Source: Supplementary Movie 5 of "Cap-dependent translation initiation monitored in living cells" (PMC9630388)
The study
The authors tag translation initiation factors and follow their diffusion in living cells, using fluorescence correlation spectroscopy and single-particle tracking, to study how these factors bind mRNA in cell lines and neurons.

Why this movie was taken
It follows single molecules of the cap-binding factor eIF4E in a mature dendrite of a dissociated, cultured neuron (rat, according to the matching figure) expressing exogenous Halo-eIF4E. The figure describes activated neurons; activation was by withdrawal of the sodium channel blocker TTX. Halo-eIF4E carries two dyes: JF549, and photoactivatable PA-JF646, switched on sparsely by brief 407 nm pulses about once a second so that single molecules can be tracked. Green is probably PA-JF646 and magenta JF549, but the movie caption does not give the colours. Single view; the white box marks a spine-enriched region. The figure gives 56 frames per second. The printed clock runs from 00:00:00 to 00:33:16, most likely about 33 s. No scale bar is visible.

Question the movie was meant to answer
Where do single eIF4E molecules appear in and around the dendrite, and how do they move there?

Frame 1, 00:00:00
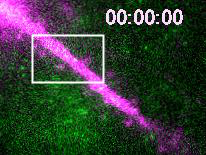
This dendrite carries its own translation machinery, so a neuron can make proteins near the synapses that need them. eIF4E binds the 5′ cap of mRNAs and, when joined to the scaffold eIF4G, helps recruit the small ribosomal subunit. From other work, 4E-BPs compete with eIF4G for eIF4E, and mTOR phosphorylation of 4E-BPs releases it (PMC12644199). A free eIF4E molecule should diffuse fast, while one held on an mRNA or a larger complex should slow or pause; the experiment reads binding from that difference in movement. TTX withdrawal, if this is one of the activated neurons, restores firing and should raise the demand for local translation.

Halo-eIF4E already occupies the whole dendrite: the JF549 signal (assigned by likely colour) fills the shaft continuously as it narrows, probably away from the soma, as expected of an abundant, soluble protein. Small side bulges, some in the boxed region, are probably spines containing eIF4E.

The PA-JF646 channel also follows the shaft faintly, either a pool of activated eIF4E or leakage from the bright JF549. Two compact points stand out on it inside the box, the brighter one in mid-shaft and a weaker one nearer the thick end, and are candidates for single or clustered eIF4E. The broad haze and specks beside the dendrite may be background, loose dye or neighbouring processes. One frame cannot reveal movement or binding.

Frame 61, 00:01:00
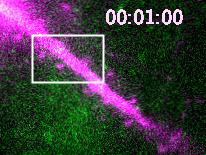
Over about one second, the dendrite keeps its Halo-eIF4E pool steady: JF549 still fills the shaft, and the small side protrusions stay in the same places, including those in the boxed region. That persistence strengthens their reading as spines holding eIF4E rather than noise. A steady bulk signal does not mean still molecules, because diffusing eIF4E exchanges places without changing the average.

Within the shaft, two PA-JF646 points behave differently. The one in the mid-boxed shaft holds its place for roughly 0.4 s and is then gone, which is long for free eIF4E and fits one molecule held on something large before bleaching, blinking or leaving. The weaker one nearer the thick end remains at its site throughout, so it may be a stable cluster or another long-lived emitter rather than one molecule; neither shows what it is bound to.

Outside this dendrite, several spots also hold nearly the same position for a few tenths of a second or longer. A thin JF549-labelled process crosses that area, but the long-held spots do not sit on it, so they are probably immobilised dye or molecules in unlabelled-looking processes. Holding still is therefore not specific to this dendrite.

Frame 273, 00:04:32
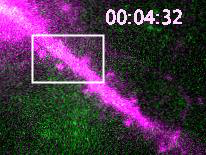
A molecule, probably eIF4E, is held in the dendrite for about 1.6 s. In the mid-boxed shaft a PA-JF646 point switches on within one 0.07 s step about 0.4 s into this interval, stays within a spot's width, and switches off just as abruptly at about 3 s on the clock. That all-or-none behaviour is expected of one molecule rather than noise. Freely diffusing eIF4E would cross a dendrite's width in well under a second, so this one is probably attached to something large, such as an mRNA or initiation complex, although stuck dye would look the same. The site is close to where a shorter-lived point sat at the start, so it may bind repeatedly.

The point nearer the thick end persists through the whole interval, as it did before, which argues for a stable body or cluster there. Signal also visits the protrusion just beyond the box for about 0.4 s near 2.2 s on the clock.

Outside the dendrite, one PA-JF646 spot holds its place for nearly 1.5 s, so standing still is not by itself evidence of cap binding. The shaft and spines keep their JF549-labelled pool, with no visible reorganisation in about 3.5 s.

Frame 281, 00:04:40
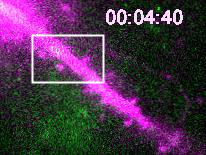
The proximal boxed shaft keeps its fixed PA-JF646 site through these 0.14 s, in every view, so the pale signal there is not a molecule newly smeared by diffusion. It outlasts what one freely diffusing eIF4E could do, and points to a stable cluster, a trapped group of molecules or a non-specific emitter.

A second point lies a little toward the thicker end and shifts by about a quarter of the shaft's width between views. That is the sort of slow movement expected of eIF4E carried in a large complex, though three views and a dim spot cannot exclude two molecules. Faster eIF4E is probably missed: at a few square micrometres per second, plausible for a free protein of this size, a molecule would travel about a micrometre between these views.

The small spine on the lower side of the boxed shaft keeps its Halo-eIF4E, and its pale centre is probably a steady faint signal or noise. The JF549 pool is otherwise unchanged, as expected over so short a time.

Outside the dendrite, a compact PA-JF646 spot is present midway and gone at the end, while another appears elsewhere far from the shaft. These are probably separate dye molecules blinking or passing through focus, not one moving molecule.

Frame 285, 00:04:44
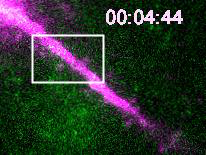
The dendrite almost certainly did not lose eIF4E or thin over these roughly 0.07 s, although JF549 fades along the whole shaft, at its margins and in the spines together. Free eIF4E would diffuse only about a micrometre in that time, and emptying spines through their necks should usually take longer, so a coordinated withdrawal is implausible. The background far outside the dendrite falls in the same step, while the PA-JF646 haze stays level. A change in JF549 excitation or display fits better than any cell response.

The small lower spine in the box keeps its place but now looks pale throughout. That weakens the earlier idea of a single molecule at its centre, since dimmer JF549 over the same haze would do this.

The fixed PA-JF646 site in the proximal boxed shaft is still in place, and the second point toward the thicker end remains near it. Because the site did not change when JF549 dropped, it is not an effect of JF549 brightness; whether it is clustered eIF4E or another long-lived emitter is open.

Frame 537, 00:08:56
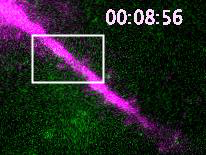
The dendrite holds its eIF4E in a steady distribution over about 4 s, with JF549 still filling the same shaft and protrusions. The earlier overall dimming has not led to any loss of protein or shape. Near 7.2 s on the clock the PA-JF646 channel also drops within one 0.07 s step, by about half over the thin shaft and by about a fifth in the background. Protein cannot leave a dendrite that fast, so this is again an imaging change, and individual spots stand out better after it.

The fixed site in the proximal boxed shaft persists throughout. Beyond the box, a spot in the shaft moves back toward the box by a little more than a shaft's width within about 0.5 s near 6.5 s, probably one eIF4E molecule slow enough to follow but not fixed.

The protrusion just beyond the box is occupied for about the last second: PA-JF646 signal lies first at its outer edge, then shifts into it. This is probably labelled eIF4E moving within or close to a spine, though it cannot show mRNA binding.

Far from the dendrite, one site kept PA-JF646 signal for about 2.5 s while moving within less than half the shaft's width. It is probably stuck dye or protein in another process, so a long dwell alone does not identify cap-bound eIF4E.

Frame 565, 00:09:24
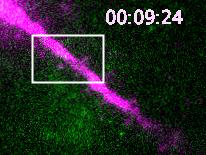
A labelled molecule, possibly eIF4E, is held at the outer edge of the protrusion just beyond the box. Its PA-JF646 spot appears about 0.1 s into this half-second interval, brightens, stays almost in place for roughly 0.3 s, then is nearly gone. A freely diffusing protein should leave such a small area within tens of milliseconds, so this molecule is probably bound to something large or trapped in a spine head; the fading is probably bleaching or a move out of focus. It lies farther from the shaft than the pale point at the start of the interval, where JF549 is weak, so it may be a different molecule and could belong to a touching process.

In the boxed shaft there are two sources. The fixed site nearer the thick end stays where it was, while a separate spot just distal to it is present for most of the interval and shifts back and forth by up to about half the shaft's width. That fits slow eIF4E moving with a large complex, with no net direction. Another spot away from the dendrite also holds its place briefly, so pausing alone still cannot identify mRNA binding.

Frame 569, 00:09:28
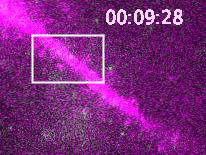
The dendrite has almost certainly not gained or released eIF4E in these roughly 0.07 s. JF549-channel signal rises everywhere at once, by nearly the same amount far outside the cell, whereas eIF4E could diffuse only about a micrometre. A uniform step in background light or display level is more likely, and it also makes the shaft look broader; nothing here shows that a photoactivation pulse caused it. The spines, including the lower one in the box, stay in place.

A compact PA-JF646 spot is distinct again at the outer edge of the protrusion just beyond the box, about where the held molecule had nearly vanished. If this is the same molecule, it blinked or briefly left focus, so my earlier preference for bleaching looks weaker; its dwell would also be longer than 0.3 s. A newly activated molecule at that site is possible too. Another spot, well away from the shaft, also stays put, so holding still does not establish cap binding. In the boxed shaft, the fixed site and the mobile spot just distal to it are both still there, so the brighter JF549 has not hidden them.

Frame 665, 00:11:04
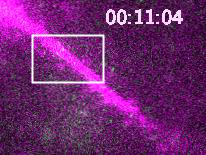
Labelled molecules, possibly eIF4E, stay in or near the protrusion just beyond the box for most of this interval. The PA-JF646 spot at its outer edge dims within about 0.3 s but faint signal continues for about another second, shifting inward to the protrusion; after a gap of a few tenths of a second a spot is back at the outer edge, slightly farther from the box. One molecule wandering in a spine head would do this, and so would successive molecules trapped at one site, so I would not join the sightings into one dwell.

In the boxed shaft, the mobile spot just distal to the fixed site wanders by less than a shaft's width for about a second, then falls back toward the thick end and is lost. It could be one eIF4E molecule in a large, slowly moving complex. The fixed site itself stays, somewhat dimmer.

Far from the dendrite, another spot flickers at one fixed place for over a second and is gone by the end, probably immobile dye or protein. Recurrence alone therefore cannot show mRNA binding. Dendritic eIF4E is probably unchanged: the raised JF549-channel background has eased only slightly and is still shared by the whole field.

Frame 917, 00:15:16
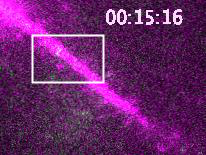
A labelled molecule, probably eIF4E, slows and stops in the boxed dendrite. About 0.7 s into these roughly 4 s, a PA-JF646 spot beside the fixed proximal site shifts outward by about a shaft's width within some 0.3 s, then locks in the mid-boxed shaft and stays there to the end, about 3 s so far. It lies within a spot's width of two earlier, shorter dwells, so this place probably offers something that holds eIF4E, such as a large mRNA complex, although a sticky structure would do the same. A second mobile spot moves between the two sites for about 1.5 s and does not stop, and the fixed proximal site persists.

The boxed spine keeps its own Halo-eIF4E store. JF549 shows a compact spot set off from the lower side of the shaft, as expected of a spine head on a thin neck; its pale centre is not evident now, so that single-molecule reading stays weak.

PA-JF646 signal occupies the protrusion just beyond the box for about the first two seconds, is not distinct for over a second, and ends as a pale point there. Successive molecules visiting a spine seem likelier than one dwell. Well outside the dendrite, one site lights twice, nearly 3 s apart, so repeat sightings do not require mRNA binding. The shaft's JF549 pool is otherwise steady.

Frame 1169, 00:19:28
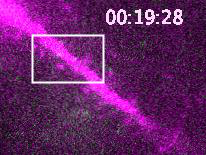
The held molecule, probably eIF4E, keeps its place in the mid-boxed shaft for all of these roughly 4 s, at steady brightness and within a spot's width. Its dwell is now over 7 s, far beyond anything free diffusion allows, so it is tethered to a structure that hardly moves. A stationary mRNA complex is one candidate; a non-specifically stuck dye is another. The fixed site nearer the thick end also persists, and between these two a further spot drifts distally in the first second or so, showing that other labelled molecules still move past.

Labelled molecules visit the protrusion just beyond the box for about the first 1.2 s, reaching its outer edge near 0.7 s. No sustained spot is seen there for nearly 3 s, then a fainter one returns at the end, slightly nearer the box. Successive molecules fit that gap better than one continuous dwell, although blinking is possible. JF549 remains in the protrusion while the spot is absent, which strengthens the spine reading over a separate touching process, without excluding one.

The boxed lower spine keeps its JF549-labelled eIF4E, and the shaft pool shows no lasting redistribution.

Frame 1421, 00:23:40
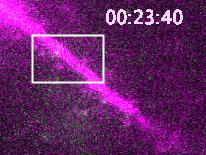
The molecule held in the mid-boxed shaft is lost about 1.1 s into this interval, after some 8.5 s at one place. Its signal goes to background within about 0.1 s, without visibly moving off, so bleaching, blinking or a quick release followed by fast diffusion are all possible; the loss does not date an unbinding. The nearby fixed site stays at its usual place throughout, which now sets it apart: single molecules come and go around it, but it does not.

The protrusion just beyond the box holds labelled molecules, possibly eIF4E, much of the time over these roughly 4 s, shifting slightly between its outer edge and the side nearer the box. Earlier intervals had long gaps, so this fits either one molecule wandering within a spine head or frequent replacement by newly activated ones.

In the shaft beyond the box, a spot moves outward by about one shaft's width within about 0.3 s near 22 s on the clock, so labelled molecules do travel along the dendrite.

Outside the dendrite, a spot within the haze below it keeps a fixed place, so staying put still does not establish cap binding. The JF549-labelled pool and the boxed lower spine persist, without lasting redistribution.

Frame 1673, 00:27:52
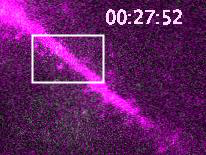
Labelled molecules, probably eIF4E, both pause and move along this dendrite in the same few seconds. On the upper side of the boxed shaft, near a small spine, a PA-JF646 spot moves along the margin and then stays within about half a shaft's width for over a second. That fits a molecule lingering at a spine base, perhaps on a complex there. In the shaft just past the box, another spot appears about 3.3 s in and has shifted outward by about a shaft's width by the end. The fixed site in the proximal boxed shaft does not move meanwhile, so this is not drift of the whole field; motor-driven transport or a run of diffusion are both possible.

The protrusion beyond the box is occupied at its outer edge between roughly 1 and 2 s, with the spot moving farther from the shaft, beyond the JF549-filled part, and possibly into another process. It is then empty of sustained signal while JF549 remains, so the spine probably keeps its Halo-eIF4E pool as individual labelled molecules bleach, blink or leave.

Well outside the dendrite, a PA-JF646 spot holds one place for nearly 4 s, then is lost. It is probably stuck dye or protein, and it outlasts most candidate dwells in the dendrite, so immobility alone cannot establish cap binding.

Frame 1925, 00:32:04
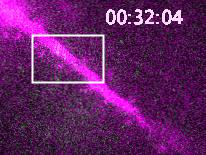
A labelled molecule, probably eIF4E, continues outward along the dendrite beyond the box for about the first half second, moving by about a shaft's width. Joined to its earlier positions it covers roughly two shaft widths in a little over a second. Over the same time another spot moves outward in the thick part of the dendrite, while the fixed site in the proximal boxed shaft stays still. From other work, dendritic β-actin mRNA runs at about 1 µm/s (PMC9804286), so eIF4E carried with a moving mRNA complex is plausible, but without a scale bar, and with paths this short, diffusion cannot be excluded.

Few spots are then visible until several appear one after another between about 1.7 and 2.2 s, mostly outside the dendrite. Newly activated dye, perhaps after a 407 nm pulse, would explain them, so when a spot appears need not tell us when eIF4E arrives. Two of them, well outside, stay within about half a shaft's width for about 2.6 s and 1.6 s and are probably immobilised dye or protein.

The protrusion just beyond the box keeps its JF549 pool with at most a faint visitor, so its earlier occupancy was temporary. The boxed lower spine stays in place, and its slight dimming, shared with the distal dendrite, does not establish protein loss.

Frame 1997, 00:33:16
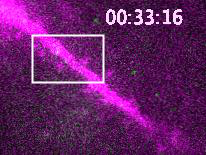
The fixed site in the proximal boxed shaft is present throughout this 1.2 s interval and brightens briefly at about 1 s, perhaps because a labelled eIF4E joined it or passed over it. A separate, fainter spot just distal to it changes place between views, as eIF4E in a slowly moving complex might. The site has held its position and much of its brightness since the start, which is hard to reconcile with one dye molecule; a cluster whose members are replaced, or a stable non-specific emitter, fits better than a single long cap-bound dwell.

The most persistent PA-JF646 signal outside lies well away from the shaft. It is visible in most views, faint then bright, and wanders back and forth by up to roughly half the shaft's width. If it is one molecule, it is confined rather than rigidly fixed. It is near, but not on, a fine JF549-labelled process, so slow motion too can occur without a visible link to dendritic mRNA.

The boxed spine and the protrusion beyond the box keep their JF549-labelled Halo-eIF4E, and the shaft pool is steady. The movie therefore ends with molecules that pause or move in a stable pool, but no demonstrated cap binding.

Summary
A neuron makes some proteins in its dendrites, near synapses. eIF4E supports this by binding mRNA caps and, with eIF4G, helping recruit ribosomes; 4E-BPs can block that step. Free eIF4E should diffuse fast, while eIF4E on mRNA should slow.

Over about 33 s, Halo-eIF4E fills the shaft and probable spines without lasting redistribution. The JF549 dimming near 4.7 s, the lasting rise in JF549-channel background from about 9.5 s, and the drop in the PA-JF646 channel near 7.2 s each affect the whole field within 0.07 s, too broadly and quickly to be protein movement.

PA-JF646 spots, possibly single eIF4E molecules, come and go, pause and move. In the mid-boxed shaft one site holds a spot three times: for about 0.4 s at the start, 1.6 s (1.4–3 s) and 8.5 s (about 12–20.6 s). A second site, in the proximal boxed shaft, is lit throughout. The protrusion just beyond the box is occupied in bouts of about a second or more until near 26 s. Near 27–28 s a spot moves outward along the dendrite.

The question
Partly. The bulk pool shows eIF4E throughout the shaft and in probable spines (00:00:00 onward). Candidate single molecules appear in the mid-boxed shaft (00:00:00, 15:16, 19:28), at the protrusion just beyond the box (09:28, 23:40), along the shaft beyond the box (27:52), and outside this dendrite (33:16).

They move in at least three ways. Some are held within a spot's width for 0.4 to 8.5 s, far longer than free diffusion allows, and switch on or off abruptly like single dyes. Some wander by less than a shaft's width for about a second. A few travel along the dendrite, one by about two shaft widths in just over a second. Fast, free molecules are probably blurred or missed. Spots outside the dendrite also pause, for up to about 4 s, so holding still does not demonstrate cap binding. I saw no clear passage through a spine neck. I followed positions about every 0.07 s; the full 56-frame-per-second tracks could say more.

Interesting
First, a mobile molecule slowed and locked at the mid-shaft site for about 8.5 s, where two shorter dwells had occurred. It could mark a stationary mRNA complex; high confidence in the dwell, low in its cause, since a sticky structure would do the same. Test: image a labelled mRNA alongside, and compare a cap-binding mutant with Halo alone.

Second, the proximal boxed site never goes dark and hardly fades, while the surrounding PA-JF646 haze roughly halves. Dendritic spots in the companion eIF4E movies, with or without TTX, mostly fade during recording. So it is probably a cluster with replacement or a non-specific emitter, not one eIF4E molecule; moderate confidence. A few fixed spots in the haze below the dendrite also last all movie. Test: image the same dendrite before adding dye, and bleach the site to see whether it recovers.

Third, a spot moved outward by about two shaft widths near 27–28 s while the fixed sites stayed still. eIF4E carried on a transported mRNA is possible, as dendritic β-actin mRNA makes runs of about 1 µm/s (PMC9804286); low confidence, because the path is short and unscaled. Test: co-track mRNA and eIF4E with a scale, before and after blocking microtubule motors.

